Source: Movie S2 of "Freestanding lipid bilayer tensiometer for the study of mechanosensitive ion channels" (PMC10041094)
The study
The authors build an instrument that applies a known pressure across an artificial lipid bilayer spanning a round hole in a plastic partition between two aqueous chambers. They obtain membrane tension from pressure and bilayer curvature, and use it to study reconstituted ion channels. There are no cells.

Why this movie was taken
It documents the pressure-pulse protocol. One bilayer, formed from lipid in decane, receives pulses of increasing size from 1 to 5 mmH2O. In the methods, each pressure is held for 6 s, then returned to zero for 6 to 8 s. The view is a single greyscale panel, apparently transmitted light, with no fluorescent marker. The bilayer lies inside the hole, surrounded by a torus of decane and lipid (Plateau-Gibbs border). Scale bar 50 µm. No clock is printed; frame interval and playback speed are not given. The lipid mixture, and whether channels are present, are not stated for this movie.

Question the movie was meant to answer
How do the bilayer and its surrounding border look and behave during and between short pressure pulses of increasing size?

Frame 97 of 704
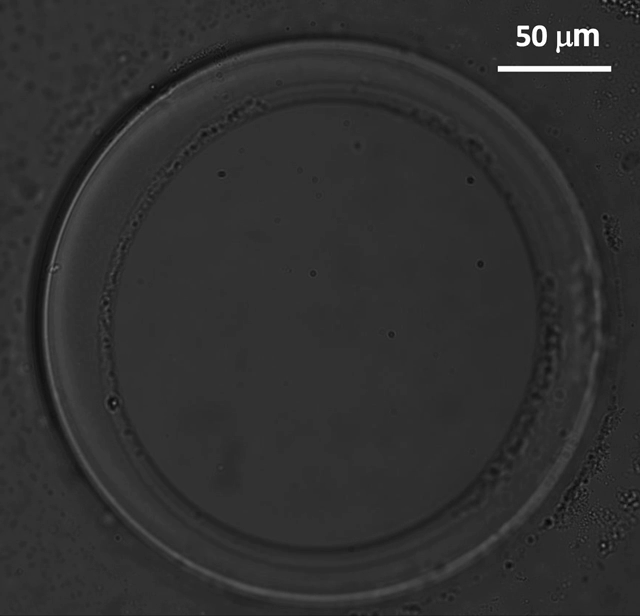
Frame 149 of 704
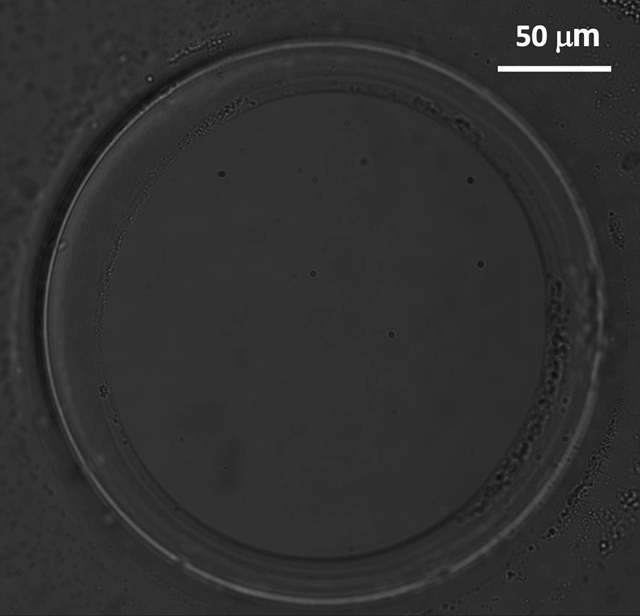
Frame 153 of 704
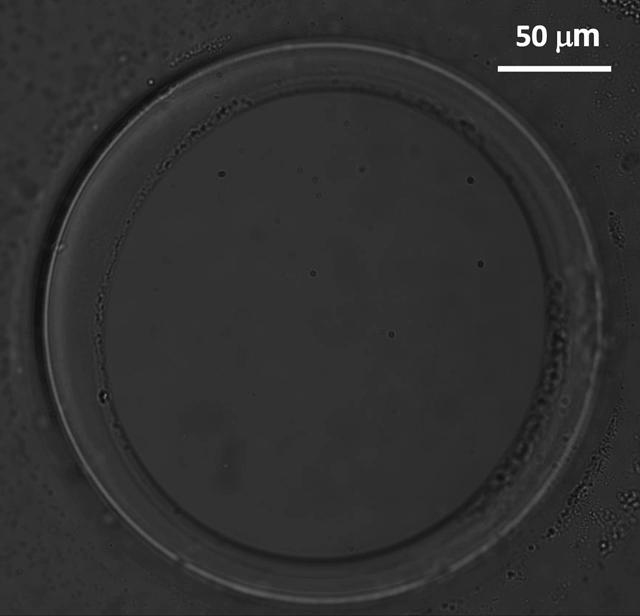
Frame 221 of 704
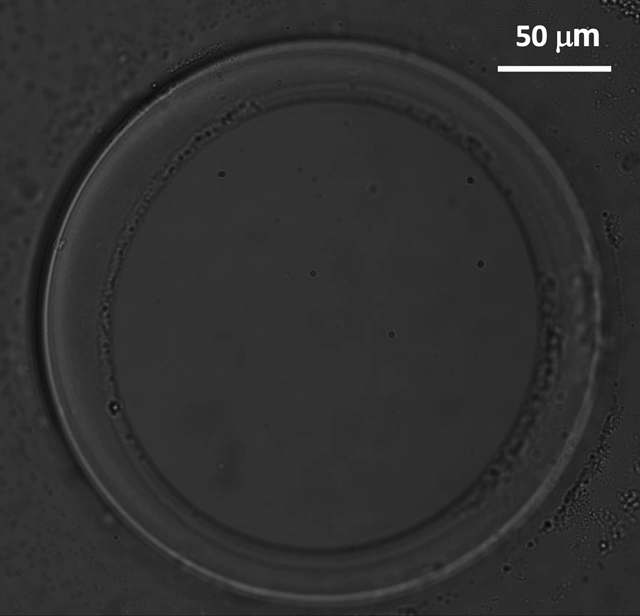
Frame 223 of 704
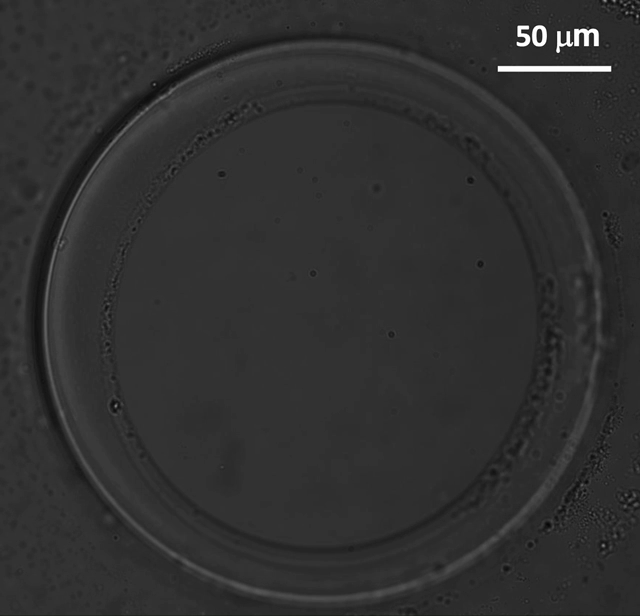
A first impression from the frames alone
Spreading under pressure and shrinking at rest do not obey the same relaxation law. After every release the outline contracts and levels off with a decay constant of about 24-34 frames that hardly depends on pulse size (notes 3-19). If one linear border viscosity and stiffness governed both directions, spreading through a hold of about 50 frames should lose roughly four fifths of its speed. Instead the creep slows only by about a quarter in the third pulse and never plateaus in any pulse. Possible inferences are that the driving force keeps rising as the film widens (a wider film is more steeply inclined at the same pressure), that zipping of monolayers is limited differently from unzipping, or that the border empties over the hole's lip during load. The background does not mention this asymmetry. It matters because tension may not be in steady state during a 6 s hold.

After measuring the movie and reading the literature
Pressurised film creeps steadily but rebounds with decay
In one artificial membrane pressed from one side, the edge kept creeping outward with only modest slowing, but after each release it came back along a clearly levelling-off curve; the paper already plots this difference for membrane area.

A lipid film across a hole is fed by a ring of oil and lipid. Pressure draws lipid into the film; release lets it go back. The first reader saw that the outward creep hardly slows while the return levels off, and proposed that the two directions obey different laws.

The limits come first. There is one bilayer, no pressure record and no side view, so cause cannot be tested. When the record is fitted as a whole, different rates for loading and rest are needed in 3 of 6 rim sectors and not in the other 3.

The observation itself holds. The return has time constants of 24-28 frames after four pulses and 38, window-dependent, after the last. Holds at 2 to 5 mmH2O give 37, 54, 67 and 73 frames. A hold decays more slowly than its own rest over equal windows in 4 of 4 testable pulses and 24 of 24 sector-pulse pairs, though sectors are not independent. Simulations separate 28 from 60 frames, but 37 is marginal. Fixed specks do not drift beyond 2 px.

The interpretation is only partly supported. Two rates beat one by little (0.318 against 0.337 px, about 2.5 standard errors); shifting assumed release times by three frames nearly closes the gap in one direction. A linear response with two time constants has a smaller residual, 0.25 px, but gives almost equal constants in both phases and so misses the contrast. No model tried fits everything. I favour continued supply from the border; that pressure cancels border stiffness is a guess.

Movie S1 agrees in kind, 1 of 1: long growth at 4 mm, then fast collapse, although its outline is mostly a bubble beyond the hole.

The source paper already shows this. Its text describes constant-rate growth until pressure is removed, calls it runaway, and keeps pulses under 6 s. Fig. 5A,B show straight loading and decaying contraction; Fig. 5C shows tension changing during holds; Fig. 8A is the long hold that the reader wanted. What remains is the explicit rate comparison and the rim measurement.

One leftover: the rim radius grew 3-5% within each of 4 holds, while the paper takes the radius from a single image, and PMC9144669 says it is unknown whether the border acts as a fixed edge. If the radius was not updated, late tensions would be low. Optical contributions are unmeasured, and the paper's area methods agree at equilibrium, so I give this 0.25. A capacitance trace recorded with this view would decide.

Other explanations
1. Linear response with two relaxation times and pulse history. For: lowest residual (0.25 px), time constants poorly pinned (22 and 84, or 27 and 147 frames). Against: it has free amplitudes per pulse, forcing proportionality to pressure raises rms to 0.43, and its fitted curve gives nearly equal constants, 32-33 in holds and 30-31 in rests, so it does not reproduce the split in the data. 0.25. The two-rate model reproduces the split only in part (64 vs 36) and has the larger residual: no model tried captures everything.
2. Pressure rising through the hold. Against: manometer speed about 3 mm/s; flat pressure in Fig. 5A, for another bilayer. Not measured here. 0.05.
3. Zipping and unzipping with different friction. Untested. 0.15.
4. Optics of a tilting border. Explains the onset and release jumps; striations in the border move with the rim, against a purely optical creep, but the sector dependence (top/right versus bottom) could be partly optical or geometric. 0.15.
5. Border emptying over the hole lip. Rim stays inside the hole in Movie S2. 0.1.

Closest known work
Nearest: PMC10041094 (source, opened): same asymmetry, in area. Left over here: rim radius by sector and explicit rate comparison.
PMC9144669 (passages opened): capacitance recovers quickly from modest loads and slowly or not at all from large ones; says it is unknown whether the border supplies lipid or is a fixed edge. No rim tracking in passages read.
PMC11192074 (passages opened): same laboratory; same equation, with a stated to be the radius of the hole. No rim kinetics in passages read.
PMC4360637 (passages opened): contact bubble bilayers under pressure; no relaxation law in passages read.
PMC5159868 (opening of abstract only): bilayer area against time, no pressure pulses mentioned.

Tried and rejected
First continuous-state fit wrong (starting radius mis-set, rms about 10 px); corrected in a check. Separate hold rate for each pulse gained nothing. Pulse 1 hold dropped: truncated and touching the release ramp. Left rim dropped: poor contrast. Movie S1 lower-edge trace dropped: locked on to a stationary shadow. An earlier draft treated the two-time linear model as a strong rival because of its residual; a check showed it does not reproduce the hold/rest split. Eight literature searches were made; older film-mechanics papers cited by the source were not read.

